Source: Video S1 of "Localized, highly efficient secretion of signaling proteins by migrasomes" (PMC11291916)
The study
The authors work with cultured mouse L929 cells. Migrasomes are large vesicular structures, around 2 µm across on average, that form on retraction fibers, the thin membrane tethers at the trailing edge of a migrating cell. They contain smaller intraluminal vesicles. The authors ask where these vesicles come from and what happens to them, using electron microscopy, live imaging and perturbations.

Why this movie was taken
Calcium is known to be essential for SNARE-mediated vesicle fusion, so the authors imaged calcium in and around migrasomes. The cells stably express Tspan4 tagged with BFP (T4-BFP, cyan), used here to show migrasomes and retraction fibers, and are stained with the fluorescent calcium indicator Fluo-8 (yellow, brighter when calcium is higher). No drug treatment is stated for this movie. Single panel, both channels merged; 42 frames, 3 min apart, printed clock (HH:MM) from 00:00 to 02:03. Scale bar 10 µm.

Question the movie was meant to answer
Is there a calcium signal in migrasomes, and if so, where is it and does it change over time?

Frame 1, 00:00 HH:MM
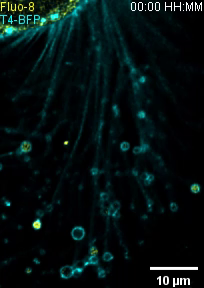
An L929 cell has crawled away, leaving its trailing membrane anchored to the substrate as retraction fibers that fan out from the rear edge of the cell body. Migrasomes swell on these tethers where tetraspanins such as Tspan4 gather into stiff, cholesterol-rich membrane domains, as other work has shown. T4-BFP therefore outlines each larger migrasome as a ring of membrane around a lumen. That lumen holds cytosol and smaller vesicles, which the T4-BFP outlines do not resolve here. If those vesicles fuse with the migrasome membrane by SNAREs, calcium should be needed as the trigger, so Fluo-8 asks whether migrasomes carry a calcium signal of their own.

At the start, many migrasomes have already formed, mostly far from the cell body, and calcium differs sharply among them. A few hold strong Fluo-8 signal inside the Tspan4 ring, including isolated ones to either side of the main fiber bundle, while the largest, nearly 3 µm across, is almost dark. The fibers show little Fluo-8, and the cell body has a grainy signal. Neighbours thus appear to set calcium independently, although Fluo-8 is not ratiometric, so unequal dye content or leaky membranes could contribute. One frame cannot tell lasting differences from brief calcium rises.

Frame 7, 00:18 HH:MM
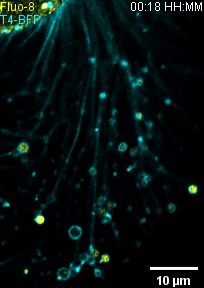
Individual migrasomes are raising their calcium one at a time, over minutes, and holding it. A migrasome near the far end of the central fibers was almost dark at the start. It gains faint Fluo-8 signal from about 00:03, then brightens step by step until its lumen is strongly lit at 00:18. Two smaller ones on a fiber bundle nearer the cell light up by about 00:12. The isolated migrasome right of the main bundle more than doubles its signal, while the one to the left stays strongly lit. Strong signal is thus a lasting state, although 3-min sampling would miss fast spikes. A compact bright body between the left and central fibers is present only at 00:00 and probably drifted through.

The largest migrasome stays dark, so neither a field-wide dye change nor size alone explains the rises. Probably each migrasome slowly takes in calcium, or loses its capacity to export it; local dye gain or membrane leak remains possible.

Meanwhile Tspan4 gathers into new bright spots on fibers closer to the cell, probably young migrasomes, most still with little Fluo-8 signal.

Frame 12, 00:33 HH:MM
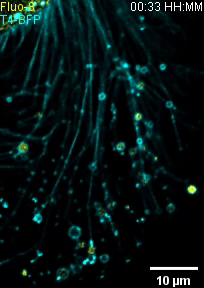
Two of the brightest migrasomes abruptly lose their Fluo-8 signal, yet keep their Tspan4 membrane. The isolated one left of the main bundle stays strongly lit until 00:27 and is dark by 00:30. The one that had brightened stepwise near the far end of the central fibers follows between 00:30 and 00:33. Each leaves a ring around a dark lumen, so bright states can end within one 3-min interval, after a rise that took about 15 min in the second case.

Such complete, separate losses probably mean the membrane became leaky and dye escaped, though rapid calcium export would look the same. A dark lumen therefore need not mean low calcium: the largest, still dark, could have lost its dye before the movie began.

Not every fall is complete. A small migrasome on the left-hand fibers first lights at 00:21, then drops to about half by 00:27 and stays weakly lit, so its calcium may fluctuate, or it may shift in focus. The brighter one on the right-hand fibers keeps climbing. Closer to the cell, several Tspan4 spots have swollen into rings with little Fluo-8, supporting their being young migrasomes.

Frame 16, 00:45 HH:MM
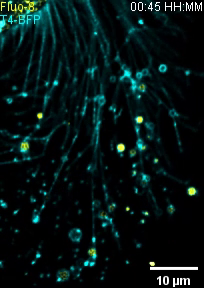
Calcium keeps rising in individual migrasomes, and in three the rise is now large. The one standing between the central and right-hand fibers holds only patchy, weak Fluo-8 at 00:33, brightens by 00:39 and is filled to its Tspan4 rim by 00:42. The small one on the left-hand fibers, weak and fluctuating until now, jumps between 00:39 and 00:42. The one on the right-hand fibers climbs more gradually and is strongly lit at 00:45. Neighbours and connecting fibers stay dim, so calcium probably enters each migrasome locally, faster than it can be removed, while the membrane still retains dye. Local dye gain remains possible.

Near the far end of the central fibers, a dark-lumen ring, probably the one that had just lost its signal, disappears by 00:36, which fits rupture and collapse or detachment. The isolated migrasome that went dark by 00:30 becomes a compact Tspan4 spot at the end of its fiber; it may have collapsed, or only turned so that its ring is not in view. Compact, very bright bodies seen for a single frame at 00:42 and 00:45 probably drifted through. The largest migrasome and the young rings nearer the cell remain dark.

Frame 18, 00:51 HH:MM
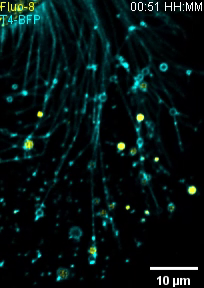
Migrasomes that reached high calcium mostly hold it, while fibers near them break. The one between the central and right-hand fibers, the small one on the left and the one on the right-hand fibers all stay strongly lit through 00:51. Several are near the top of the display range, so a further rise could be hidden. Sustained signal means their membranes still retain dye, with calcium entry probably outpacing removal. Weak Fluo-8 appears in a ring on the central fibers by 00:48, perhaps the start of another slow rise.

At the upper right-hand junction, the Tspan4 cluster parts by 00:48, one piece moving toward the cell body. Nearby fiber fragments dwindle to a speck. Tethers under tension have probably snapped and recoiled, yet the adjacent bright migrasomes keep their signal, so local fiber breakage need not empty them. In model membrane tubes too, swellings stayed intact after the tube ruptured [PMC9950420].

The isolated migrasome that went dark by 00:30 shows an open Tspan4 ring again at 00:51, so it had not fully collapsed. A small Fluo-8-bright body beside the right-hand fibers, lit since about 00:39, is gone by 00:48; leakage or detachment could explain this. The largest migrasome remains dark.

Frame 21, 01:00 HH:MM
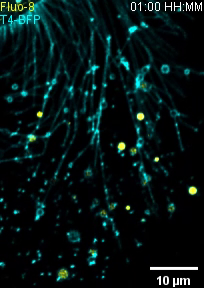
Migrasome calcium now changes in both directions as old fibers give way. The migrasome farthest from the cell brightens sharply by 01:00, so calcium can still rise late, long after its ring formed. A small bright migrasome beyond the right-hand fibers instead goes dark between 00:57 and 01:00 while its Tspan4 spot stays put, so it lost dye or calcium without detaching.

Where fibers cross on the left, a large migrasome is drawn about 1.4 µm up against the junction from 00:51 to 01:00. Its total signal falls by about half, but its lit area shrinks as well and what remains is still bright. Tilting or sinking partly out of focus would explain this as well as a slow leak.

On the central fibers, a long tether slackens by 00:57 and has gone by 01:00, probably broken. The migrasome near its far end had already begun to dim, so breakage need not have started that loss. The strongly lit ones hold steady, and the largest, its rim now irregular, stays dark. The cell body has by now almost left the field, so these changes go on far behind it.

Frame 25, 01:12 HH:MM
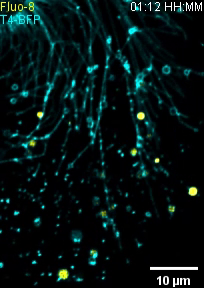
A migrasome that had held high calcium since 00:42 now fails, and its membrane can be followed afterwards. The one between the central and right-hand fibers is full of Fluo-8 signal at 01:00 and only a Tspan4 ring around a dark lumen at 01:03. The ring deforms by 01:06, and by 01:09 only small Tspan4 fragments remain. Signal loss followed by membrane breakdown favours rupture and dye escape over calcium export, and late-stage migrasomes are known to become leaky [PMC10120322]. Whether high calcium provokes rupture or an early leak raises calcium is unresolved. A small bright one near the far central fibers also empties by 01:03.

Its neighbour against the right-hand fibers brightens by 01:12, and the one farthest from the cell fills further. Beyond the right-hand fibers, a ring that had been weakly lit for some 20 min roughly doubles its signal. Calcium rises thus remain local and separate.

The largest migrasome, still dark, blurs between 01:09 and 01:12, with Tspan4 gathered at one edge. Its total Tspan4 signal does not fall, so it has probably tilted or deformed rather than collapsed.

At the left-hand crossing, the migrasome regains size and signal at 01:03 and then varies from frame to frame, as expected if it is moving through the focal plane.

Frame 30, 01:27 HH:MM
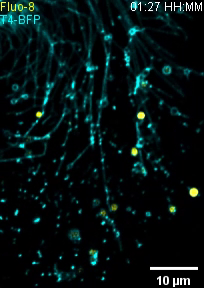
Another migrasome ends a high-calcium spell by breaking down. The one farthest from the cell, bright since about 01:00, is still full of Fluo-8 signal at 01:21. By 01:24 the signal is gone and its Tspan4 membrane is a hazy patch, which scatters into fragments by 01:27. This repeats the earlier order, so rupture with dye escape looks likely. At the left-hand crossing, a migrasome is nearly dark by 01:21, when a small bright one beyond the right-hand fibers also vanishes.

Others go the opposite way. The one against the right-hand fibers fills to strong signal, and a ring farther beyond them climbs steadily. A small one beside the far central fibers behaves differently: bright at 01:21, almost dark at 01:24 and bright again at 01:27. It probably sways through the focal plane on its tether, although real calcium oscillations, undersampled at 3 min, cannot be excluded. Several long-bright migrasomes persist, so high calcium does not force prompt rupture.

The largest migrasome keeps a rounded Tspan4 outline, and faint Fluo-8 grains appear inside it by 01:27, its first clear signal. Some dye therefore probably remains, and its calcium may be starting to rise.

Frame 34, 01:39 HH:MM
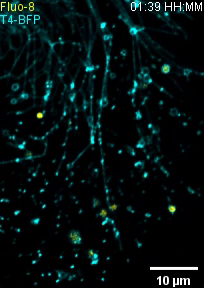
Three of the brightest migrasomes fail in this interval. The large one standing apart to the right, lit since the first frame, empties between 01:27 and 01:30. Its Tspan4 ring persists around a dark lumen through 01:36, then is only a small elongated remnant by 01:39. If dye escaped, its barrier failed minutes before its membrane visibly broke down, perhaps through a leak too small to collapse it at once. The long-bright migrasome on the right-hand fibers and its neighbour against them stay full until 01:36, and both have lost their signal by 01:39, leaving irregular Tspan4 patches as the fiber segment between them fades. A shared mechanical disturbance may have triggered both, though coincidence within one 3-min step, or light damage, remains possible.

Calcium still rises elsewhere. The largest migrasome, dark for most of the movie, roughly triples its grainy Fluo-8 signal between 01:27 and 01:33 and then holds it, so it still contains dye and can gain calcium. A ring far to the right, nearer the cell, fills steadily from about 01:27, and the one beyond the right-hand fibers completes a climb of about half an hour by 01:33.

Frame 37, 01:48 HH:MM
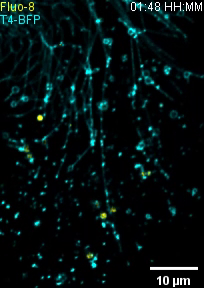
Migrasomes are losing their calcium signal faster than new rises replace it. The one beyond the right-hand fibers, which had filled slowly, is full of Fluo-8 signal at 01:42, a dark-lumen ring at 01:45, then an irregular Tspan4 patch by 01:48. The ring far to the right, nearer the cell, empties between 01:45 and 01:48, only about 20 min after its rise began, and its Tspan4 remains as a clumped cluster. The small one on the left, lit for over an hour, stays strongly lit throughout, so time at high calcium alone does not set when a migrasome fails.

The largest migrasome vanishes whole between 01:39 and 01:42, soon after its Fluo-8 signal had risen, leaving only specks of Tspan4. Detachment or abrupt collapse fits; tilt would have left most of its Tspan4 in view.

Tethers are failing too: the long left-hand fiber disappears by 01:45, and the central fiber thins above a ring where Tspan4 has gathered. One migrasome near the far central fibers brightens from 01:42. Its small neighbour fades by 01:45 and is back at 01:48, so it continues to flicker. A bright body beside these fibers at 01:45 alone probably drifted through.

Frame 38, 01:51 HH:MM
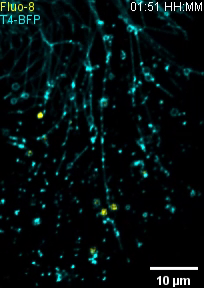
A retraction fiber tether gives way in this interval. At 01:48 the central bundle ends in a dense Tspan4 node, pulled straight by an oblique tether running away from the cell. By 01:51 the tether has parted from the node, and the freed end of the bundle hooks back on itself, while the distal piece stays straight, probably still held by the substrate. The bundle was therefore under tension, probably released when the tether or its junction broke. A Tspan4 ring just above the node is now easier to see, perhaps a migrasome no longer stretched along the fibers.

Calcium changes little elsewhere. Near the far central fibers, the migrasome that had brightened from 01:42 holds its signal, and its small neighbour, which flickers, is bright in this frame. The small one on the left is still strongly lit. At the far left, two grainy Fluo-8 bodies lie side by side at 01:48, but only one is visible just before and just after. The whole field also sits about 0.6 µm off at 01:48 and returns by 01:51, so the extra body may reflect a brief jolt or focus change rather than calcium loss.

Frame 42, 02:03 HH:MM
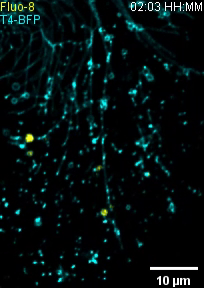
One of the longest-lasting high-calcium migrasomes now fails. The small one on the left, strongly lit since 00:42, is full of Fluo-8 at 01:54 but only a faint Tspan4 ring around a dark lumen at 01:57, and the ring has broken up by 02:00. Seventy minutes of high calcium thus ended within one step, again with signal loss before membrane breakdown, which favours rupture with dye escape. Failure need not follow a strong signal. Near the former far end of the central tether, a migrasome with grainy Fluo-8 since the start loses it by 01:54, leaving Tspan4 pieces. On the central fibers, a large one loses its weak lumenal grains between 01:57 and 02:00 as its rim clumps.

Of the far central pair, one holds its signal. The other fades at 01:54 and returns at 01:57, so this is more flicker, not failure. A strongly lit body appears beside the left-hand crossing only at 02:03, either an abrupt rise or an arrival from elsewhere.

Tethers keep failing: both fibers hanging from the upper right-hand junction are gone by 01:57, yet migrasomes below remain, probably held by the substrate. The distal oblique piece vanishes by 01:54, so its anchorage was short-lived.

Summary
As an L929 cell migrates, its rear membrane stays anchored as retraction fibers, on which Tspan4-rich migrasomes swell. At 00:00 many migrasomes already exist, only a few with strong Fluo-8 signal. The cell body has almost left the field by 01:00, and new Tspan4 rings appear on fibers nearer to it. Individual migrasomes raise calcium independently, some within 3–6 min, others over 15–30 min, and hold it for minutes to over an hour. Most of these episodes end within one 3-min step. Signal usually goes first, leaving a dark Tspan4 ring that deforms or fragments minutes later (01:00–01:09, 01:27–01:39, 01:54–02:00), which probably reflects leakage, then rupture; late-stage migrasomes are known to be leaky [PMC10120322]. Not all changes are of this kind: a few bodies flicker between frames, probably by moving through focus. Strongly lit bodies number about nine at 00:51–00:57, five at 01:24 and two at 02:03, so failures outpace new rises late on. Fibers meanwhile break and become rows of Tspan4 spots. Calcium entry probably outpaces removal while a migrasome's membrane is intact, but the entry route is not shown.

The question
Yes: migrasomes carry a Fluo-8 signal, and it changes over time. It lies in the lumen inside the Tspan4 ring, filling it in the brightest and patchy in others; retraction fibers show little. The 00:00, 00:45 and 01:12 frames show lumenal signal and differences between neighbours; 00:33–00:42 shows a rise, and 01:00–01:03 and 01:36–01:39 show losses. Even the largest migrasome, dark for about 80 min, gains signal at 01:27–01:33 before it vanishes. The movie answers presence and location clearly, but calcium dynamics only partly. Fluo-8 is not ratiometric, so dye content and leakage affect brightness; the brightest migrasomes reach the top of the display range, and 3-min sampling misses brief spikes. Vesicle fusion is not visible, so the movie does not show that this calcium triggers secretion.

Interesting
1. Signal loss often precedes visible membrane breakdown: the right-hand migrasome empties by 01:30, but its ring lasts until 01:36. A small leak could release soluble cargo before collapse. The order is fairly certain, leakage less so. Test: co-load a calcium-insensitive dye, add an impermeant dye outside, and image every second.

2. Some rings near the cell on the left stay dark from 01:12 to 02:03, while others fill. Migrasomes may differ in channels, pumps or inherited dye. The difference is clear, its cause unknown. Test: a ratiometric Tspan4-fused calcium sensor, with external calcium removed or an ionophore added.

3. Continuous fibers become beaded, then rows of separate Tspan4 spots (00:45, 01:12, 02:03). This could be tension-driven pearling and scission that isolates migrasomes from the cell; a tension jump makes model membrane tubes pearl [PMC9950420]. Beading is clear, the mechanism a guess. Light damage is possible: in the study's Myosin5a movie, without Fluo-8, many fibers and migrasomes persist for over 2 h, although the cell stays nearby there. Test: lower light dose, altered osmolarity or tension, and photobleaching to check fiber continuity.

